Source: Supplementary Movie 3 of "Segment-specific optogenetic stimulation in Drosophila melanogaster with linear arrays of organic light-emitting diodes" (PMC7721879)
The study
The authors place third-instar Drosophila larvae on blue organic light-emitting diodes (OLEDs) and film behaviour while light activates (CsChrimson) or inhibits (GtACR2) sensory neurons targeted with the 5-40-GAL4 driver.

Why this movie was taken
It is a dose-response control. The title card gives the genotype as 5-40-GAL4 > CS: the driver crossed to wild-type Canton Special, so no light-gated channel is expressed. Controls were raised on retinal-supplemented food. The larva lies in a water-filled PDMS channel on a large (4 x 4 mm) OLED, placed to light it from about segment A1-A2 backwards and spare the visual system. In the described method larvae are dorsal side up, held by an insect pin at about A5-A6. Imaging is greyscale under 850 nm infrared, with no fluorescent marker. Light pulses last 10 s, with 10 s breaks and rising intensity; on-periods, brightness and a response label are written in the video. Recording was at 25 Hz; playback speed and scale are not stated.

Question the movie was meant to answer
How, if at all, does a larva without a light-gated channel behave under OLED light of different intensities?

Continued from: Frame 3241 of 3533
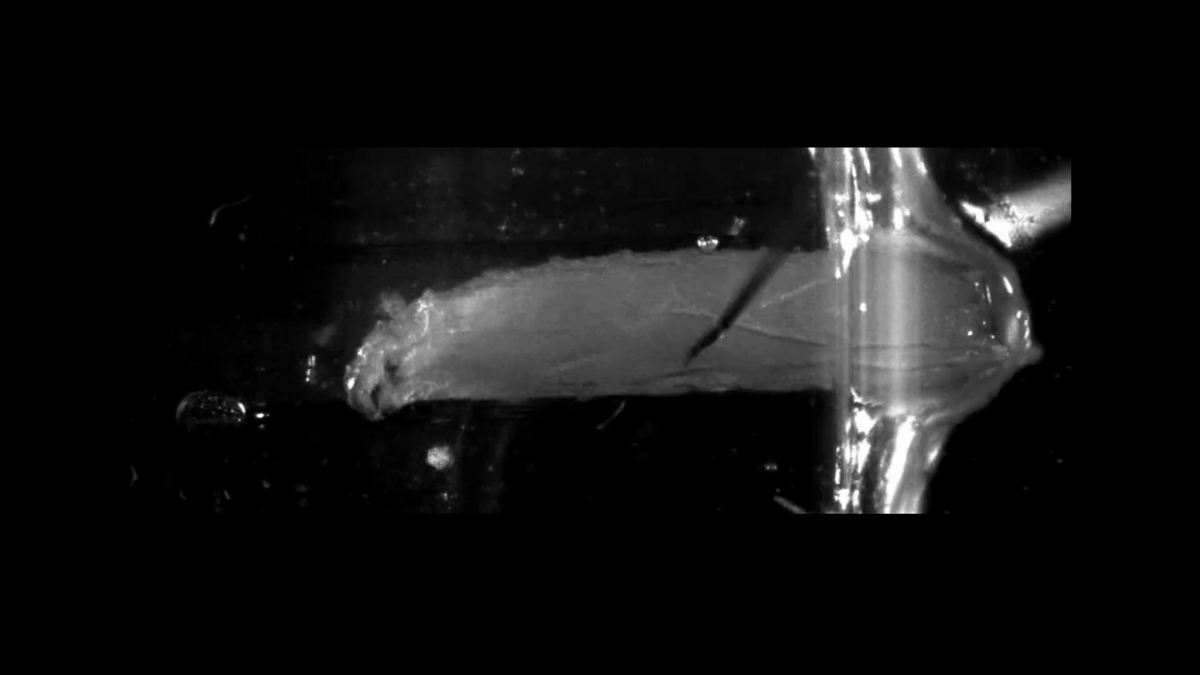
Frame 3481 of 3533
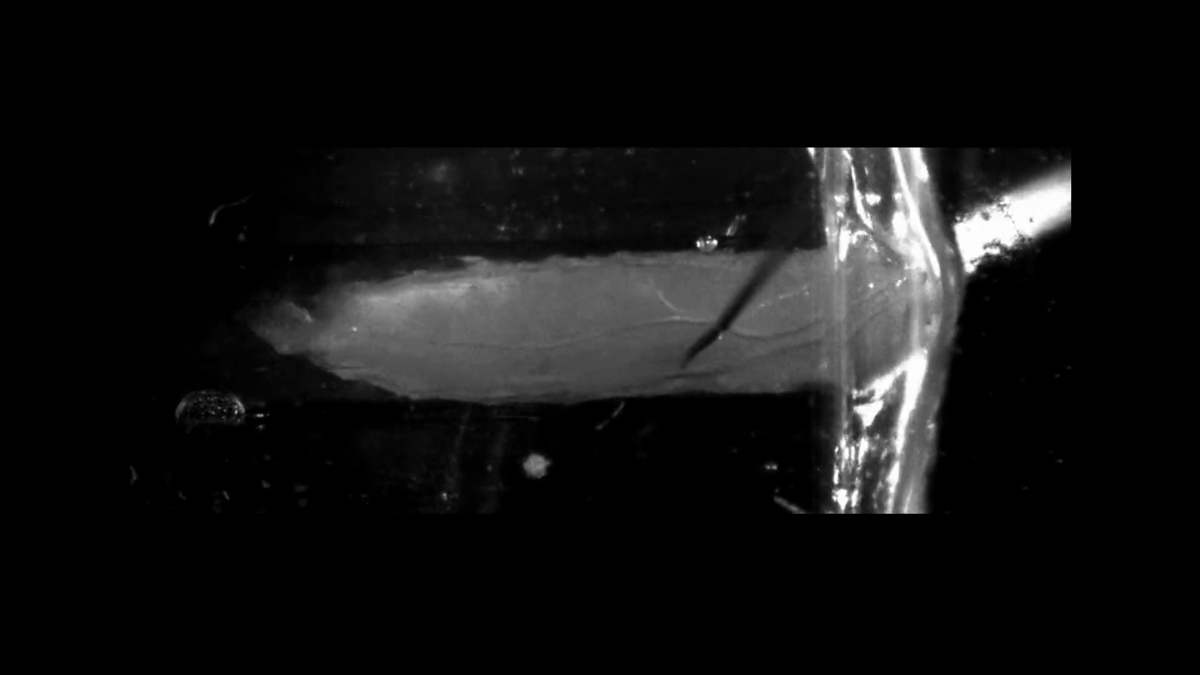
The larva stays agitated after the light has gone, first casting and then crawling fast. For about 4 s the tail remains fully out while the head alone shortens, straightens and shifts sideways, often about once a second. Crawling then resumes: the tail draws in every 0.8–1.0 s, at first slightly and then ever more deeply, until the head again reaches fully and the tracheal trunks bow as in the early strokes. On most withdrawals the head folds toward the same wall.

These strokes are about five times faster than those at the start of the recording and close to the 1.07 s stride of freely crawling third-instar larvae (PMC9199175). Slow, regular strokes have thus given way to run-like crawling, with a pause for head casting in between, as when free larvae alternate runs and casts (PMC3156121). During the pause, circuits for asymmetric anterior contraction are probably active while the posterior wave is held back.

Both phases outlast the 61 µW/mm² pulse by seconds. Lingering native photic arousal would explain this, as would warming or a growing urge to escape the pin. No opsin is needed, and losing the light alone does not restore the earlier rhythm.

The head gains much of its reach while the tail has barely moved, and reach is near maximal in strokes with modest tail withdrawal. Deep posterior contraction is therefore not required for it.

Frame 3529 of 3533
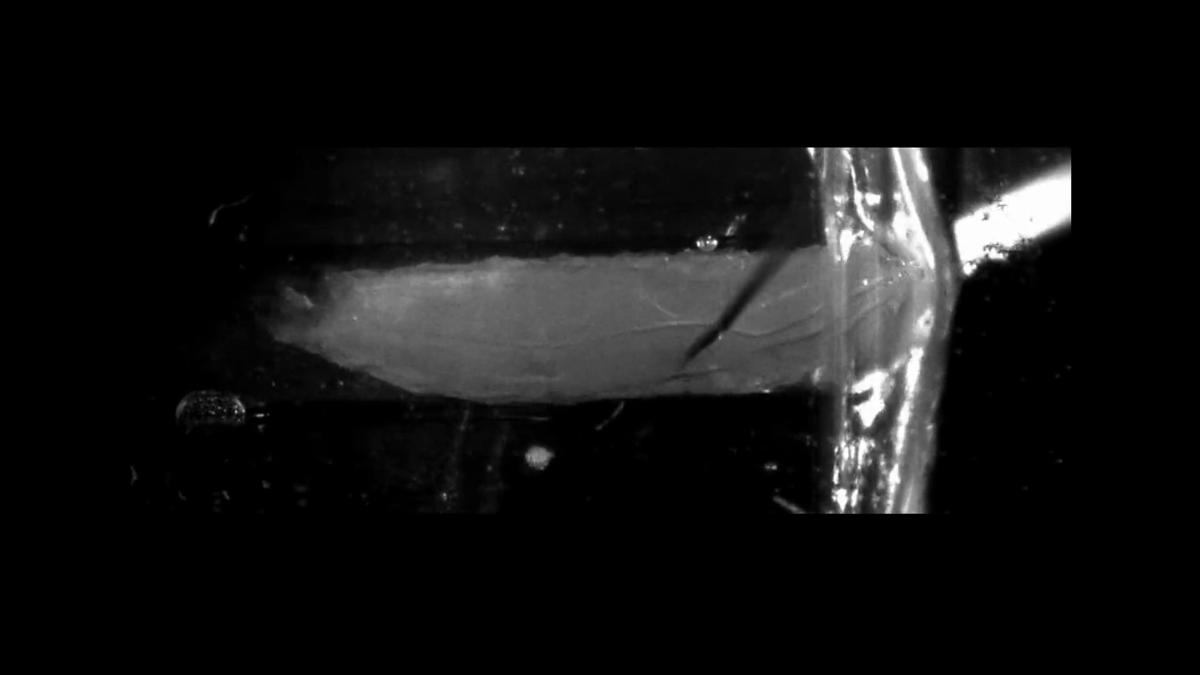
With no light on, the larva's crawling circuits complete one more fast cycle, about 1.5 s long. The tail starts outward while the head is still extended; the head then withdraws and folds toward one wall as the tail becomes fully extended. Next the head regains nearly all its reach with the tail still largely out, before the tail is drawn deeply in. By the end the tail is easing out and the head retreating. Tail relaxation before head contraction fits a forward wave, though its passage through the pinned segments is unseen. The order also supports anterior relaxation, rather than deep tail withdrawal, providing most of the reach.

This cycle is a little longer than the 0.8–1.0 s strokes before it, but still far shorter than the roughly 6 s of the first dark stroke. Ten seconds after the 61 µW/mm² pulse, the larva has therefore not returned to its slow baseline. Overall, the opsin-free larva is never arrested for long and never rolls. It ignores the dimmer pulses, but speeds up and casts more during the brighter ones, and stays in that state when they end.

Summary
The segmental motor circuits of this opsin-free larva produce crawling and head casting without needing light. Each 10 s pulse lasts 300 frames, so playback is near real time at 30 frames/s. Before light, the pinned larva made a slow stroke of about 6 s. Alternating head and tail strokes continued through pulses at 2 µW/mm² (17–27 s), 9 (38–48 s) and 15 (58–68 s) and in the dark breaks, shortening gradually to about 4.5 s in light and dark alike. In most withdrawals, segments just ahead of the pin shortened before those near the head, as expected if contraction runs tail to head, though no wave was followed past the pin.

At 32 µW/mm² (78–88 s) strokes shortened to about 3 s from a couple of seconds into the light and stayed short in the following dark, with wall-to-wall casts in both. At 61 µW/mm² (98–108 s), about 3 s after onset, orderly strokes broke into rapid head thrusts, casting, a strong fold and a 1 s hold. After light-off the larva cast for about 4 s with its tail out, then crawled with strokes of 0.8–1.5 s until the end near 118 s.

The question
Largely answered for this one animal. Without a light-gated channel, the larva was never immobilised or made to roll; at 2–15 µW/mm² it showed no visible pulse-locked response (frames 523–2329). In the authors' Supplementary Movie 1, by contrast, a GtACR2 larva falls nearly still during its 15 µW/mm² pulse. At 32 and 61 µW/mm² the control became more active rather than stopping (frames 2383–2625 and 3031–3233), agreeing with the authors' label of a light-induced, non-optogenetic response. The change began seconds after onset, not at it, and did not reverse at light-off, so this ascending series cannot separate light from warming, drift or pin irritation. Threshold and sensory route remain unresolved.

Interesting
1. Stroke time fell from about 4.5 to 3 s during 32 µW/mm² and to about 1 s after 61 µW/mm², persisting in the dark. Native light sensing may switch the circuits into a lasting aroused state. Sure of the timing, unsure of the cause. Randomise doses, include sham and temperature-matched pulses, and compare larvae lacking Bolwig organs, Gr28b or TrpA1.

2. The early strokes were about five times slower than the 1.07 s stride of free larvae (PMC9199175), but the late ones matched it. Pinning may hold the rhythm slow until arousal overrides it. Low confidence, because a generally sluggish state would look alike. Film the same larva free and pinned, with proprioceptors silenced or intact.

3. The head began its reach, and gained much of it, while the tail was still out (frames 2857–2899 and 3499–3529). Anterior relaxation, rather than deep posterior contraction, may start the reach. Sure of the order, unsure of the cause. Image muscle calcium with segment lengths at full frame rate.

